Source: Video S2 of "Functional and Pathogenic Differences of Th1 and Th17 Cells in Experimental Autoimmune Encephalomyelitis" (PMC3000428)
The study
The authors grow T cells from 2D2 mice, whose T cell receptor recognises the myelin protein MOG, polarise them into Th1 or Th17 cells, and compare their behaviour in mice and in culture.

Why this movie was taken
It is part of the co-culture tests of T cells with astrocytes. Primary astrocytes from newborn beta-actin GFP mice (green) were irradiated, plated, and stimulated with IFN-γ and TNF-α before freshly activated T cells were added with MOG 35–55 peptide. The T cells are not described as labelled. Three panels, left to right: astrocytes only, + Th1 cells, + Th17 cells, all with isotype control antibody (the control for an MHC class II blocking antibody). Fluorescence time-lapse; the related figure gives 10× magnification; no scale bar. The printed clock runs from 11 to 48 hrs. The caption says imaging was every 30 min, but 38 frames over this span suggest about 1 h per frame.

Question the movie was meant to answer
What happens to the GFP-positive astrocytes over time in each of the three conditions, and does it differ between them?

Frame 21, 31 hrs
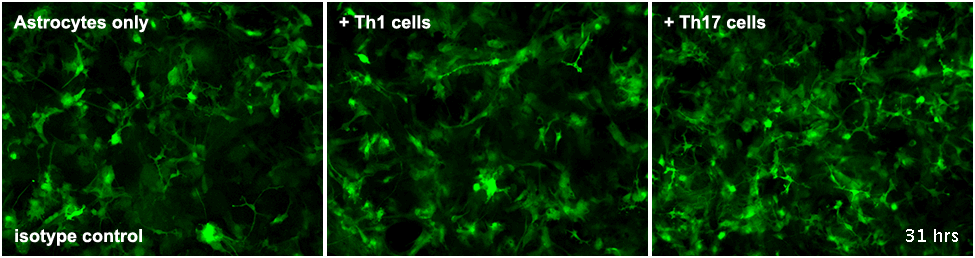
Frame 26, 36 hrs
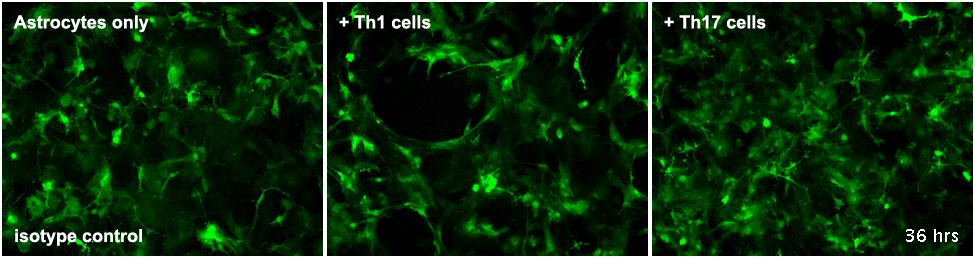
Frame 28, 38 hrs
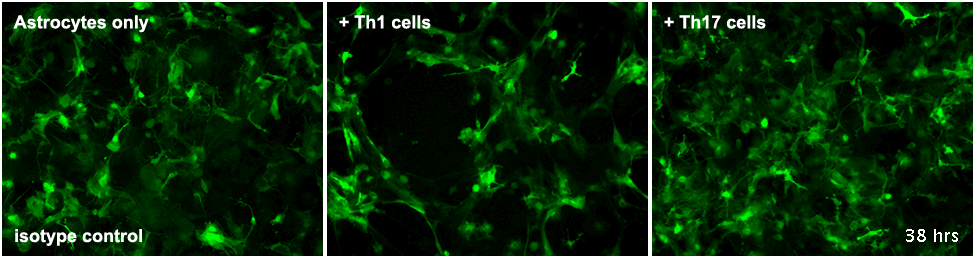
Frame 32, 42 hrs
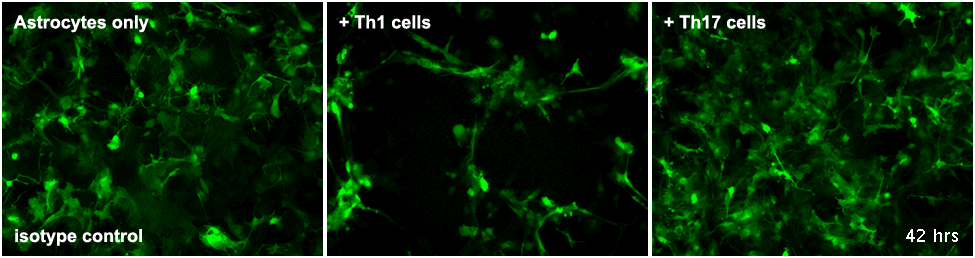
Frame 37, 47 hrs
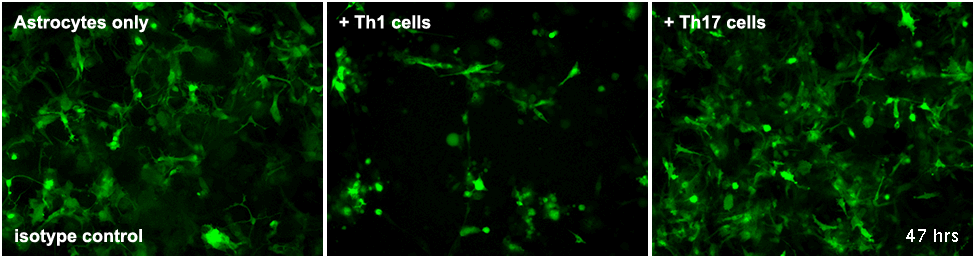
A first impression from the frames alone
The Th1-treated sheet ruptures by stick-slip, like a tensed film, after a long quiet period. Seen: after about 16 quiet hours of recording, a gap widens from about 27 h. A round, smooth-rimmed hole appears between 33 and 34 h, barely grows by 35 h, then more than doubles by 36 h, after a strand across it has gone. The main hole pauses around 38-41 h. By 42 h a cord, a dim spread sheet and the cover beside a second opening are all lost within one hour. Neither other culture does this. Known: a round hole with an aligned rim is typical of a contractile sheet losing adhesion, and direct cytotoxic killing usually acts within hours of contact. Inference: Th1 cells may slowly weaken adhesion or raise contractility until a threshold is crossed, so much of the 'astrocyte loss' would be mechanical amplification of few local injuries. An endpoint count would then overstate direct killing.

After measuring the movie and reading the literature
Th1-attacked astrocyte layers pull apart around holes
When Th1 immune cells are added to astrocyte layers, holes open and the intact cells around them move outward in nearly every case counted, as if a connected sheet were pulling apart, but most of the lost cover is matched by lost fluorescence, so tearing does not replace cell loss.

When Th1 cells are added to a layer of astrocytes, the layer comes apart around spreading holes. The first reader's description holds up well. The lower gap widens from 27 h; the upper hole goes from about 510 to 2660 pixels between 33 and 34 h, barely grows for an hour, then doubles as a bridging strand disappears, at four of four thresholds. Astrocytes alone stay intact; those with Th17 cells thin only late.

Three corrections matter. The hole grew from a gap visible in the first frame. The quiet period was not wholly quiet: the future hole lost about a third of its GFP, as did other dim parts of this layer to a lesser degree, unlike equally dim parts of the astrocytes-only panel (one well). And the later 'pause' was slow growth while other holes opened. 'Stick-slip' is too strong.

The cause is untested: nothing here measures force, myosin or death. What is seen is movement. Around newly opened voids, intact cells 15-30 pixels away moved outward in 120 of 139 voids across eight Th1 wells; near the rim it was 132 of 139, against 65 of 147 for randomly placed masks. Fibroblasts attacked by Th1 cells, which round and vanish singly, gave 50 of 90 at the longer distance, no better than chance. Small gaps in control astrocytes gave 12 of 19, with little movement.

Other measurements go against a purely mechanical story. The emptied GFP mostly does not reappear nearby (a rise in 34 of 139 voids). Bright material was kept while cover was lost in five of eight wells, including this one, but not in three. Total GFP follows cover, ending within 0.10 of it in all eight wells; here cover ends at 33% and GFP at 38%. So the claim that an endpoint count overstates loss is not supported. Whether the GFP went by death, detachment or leaving the field cannot be said. The long delay is also special: six of eight wells begin at 16-20 h.

The paper plots area loss as 'surviving cells', shows the cords in Fig 7, and proposes an unknown contact-dependent lysis; its Methods give no death dye. I found no mention of holes or retraction. Contractile hole opening is known in smooth muscle sheets (PMC10008632); what is left as new is its appearance in astrocytes under Th1 attack.

My best account is mixed: contact injury weakens the layer, the connected sheet retracts, and cells are lost meanwhile. A death dye with myosin inhibition, imaged every few minutes, would decide: if cells over the future hole take up dye first, retraction is secondary.

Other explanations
(a) Cell-by-cell killing in place, survivors forming cords passively: about 22%. For: GFP falls with area in 8 of 8 wells; nearby gain in only 34 of 139; rounded bodies, notably S4 Th1. Against: outward movement 15-30 px from the rim in 120 of 139 voids; FT7.1 fibroblasts, which do die singly, give chance in that band (50 of 90), though they are sparser and slightly outward at the rim (56 of 80, median 0.56 px). (b) Contraction or de-adhesion with little killing, cells lifting off or leaving the field: about 10%. For: anti-FasL, granzyme B inhibitor and ZVAD do not stop it (3 of 3 wells), no death dye. Against: large GFP loss; inhibitor activity not shown. (c) Drift, focus, bleaching or display: under 3%; sub-pixel shifts, stable parallel panels, random-mask null near zero. (d) Stick-slip proper: not established; one lull of one interval in S2 and plateaus in S3, at 1 h sampling, are also explained by one strand breaking and by gaps merging.

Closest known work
Nearest opened: PMC10008632 (passages): smooth muscle sheets spontaneously open holes by contractile force, with strained bridging cells, phased opening, tear-off, then retraction, modelled as brittle fracture plus dewetting. Same: hole, bridging strand, stepwise opening, gathering. Differs: no immune cells, phases of 5-10 min, tear-off there stabilises hole width whereas growth follows here, and no loss of most material. Left as new: that Th1 attack on astrocytes produces this mode of opening, with outward movement counted in 8 wells. PMC3000428 (opened): the same data as area loss. Abstract only: PMC9818602 (astrocyte traction and adhesion under ROCK/myosin II inhibition; no T cells), PMC7686573 (granzyme B cleaves matrix and receptors; its inhibitor did not stop the effect here). Searches for T-cell-driven sheet rupture gave no match; the older astrocyte-lysis papers the source cites were not opened.

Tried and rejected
Mass transfer from hole to surroundings: fails, signal within 30 px rises in 34 of 139 voids (earlier smaller count 4 of 25). Endpoint overstating loss: not supported, total GFP within 0.10 of cover at the end in 8 of 8 wells. Strict stick-slip with pauses at 38-41 h: rejected as slow continued growth. General long lag: rejected, 6 of 8 Th1 wells begin at 16-20 h. Hole from nothing: rejected, a gap was there from frame 1. Thinning unique to the hole site: rejected. Bright-signal conservation as a general rule: rejected, 5 of 8 wells. Outward flow at the rim as proof by itself: rejected, control gaps are positive in 18 of 19; the 15-30 px band is used instead.

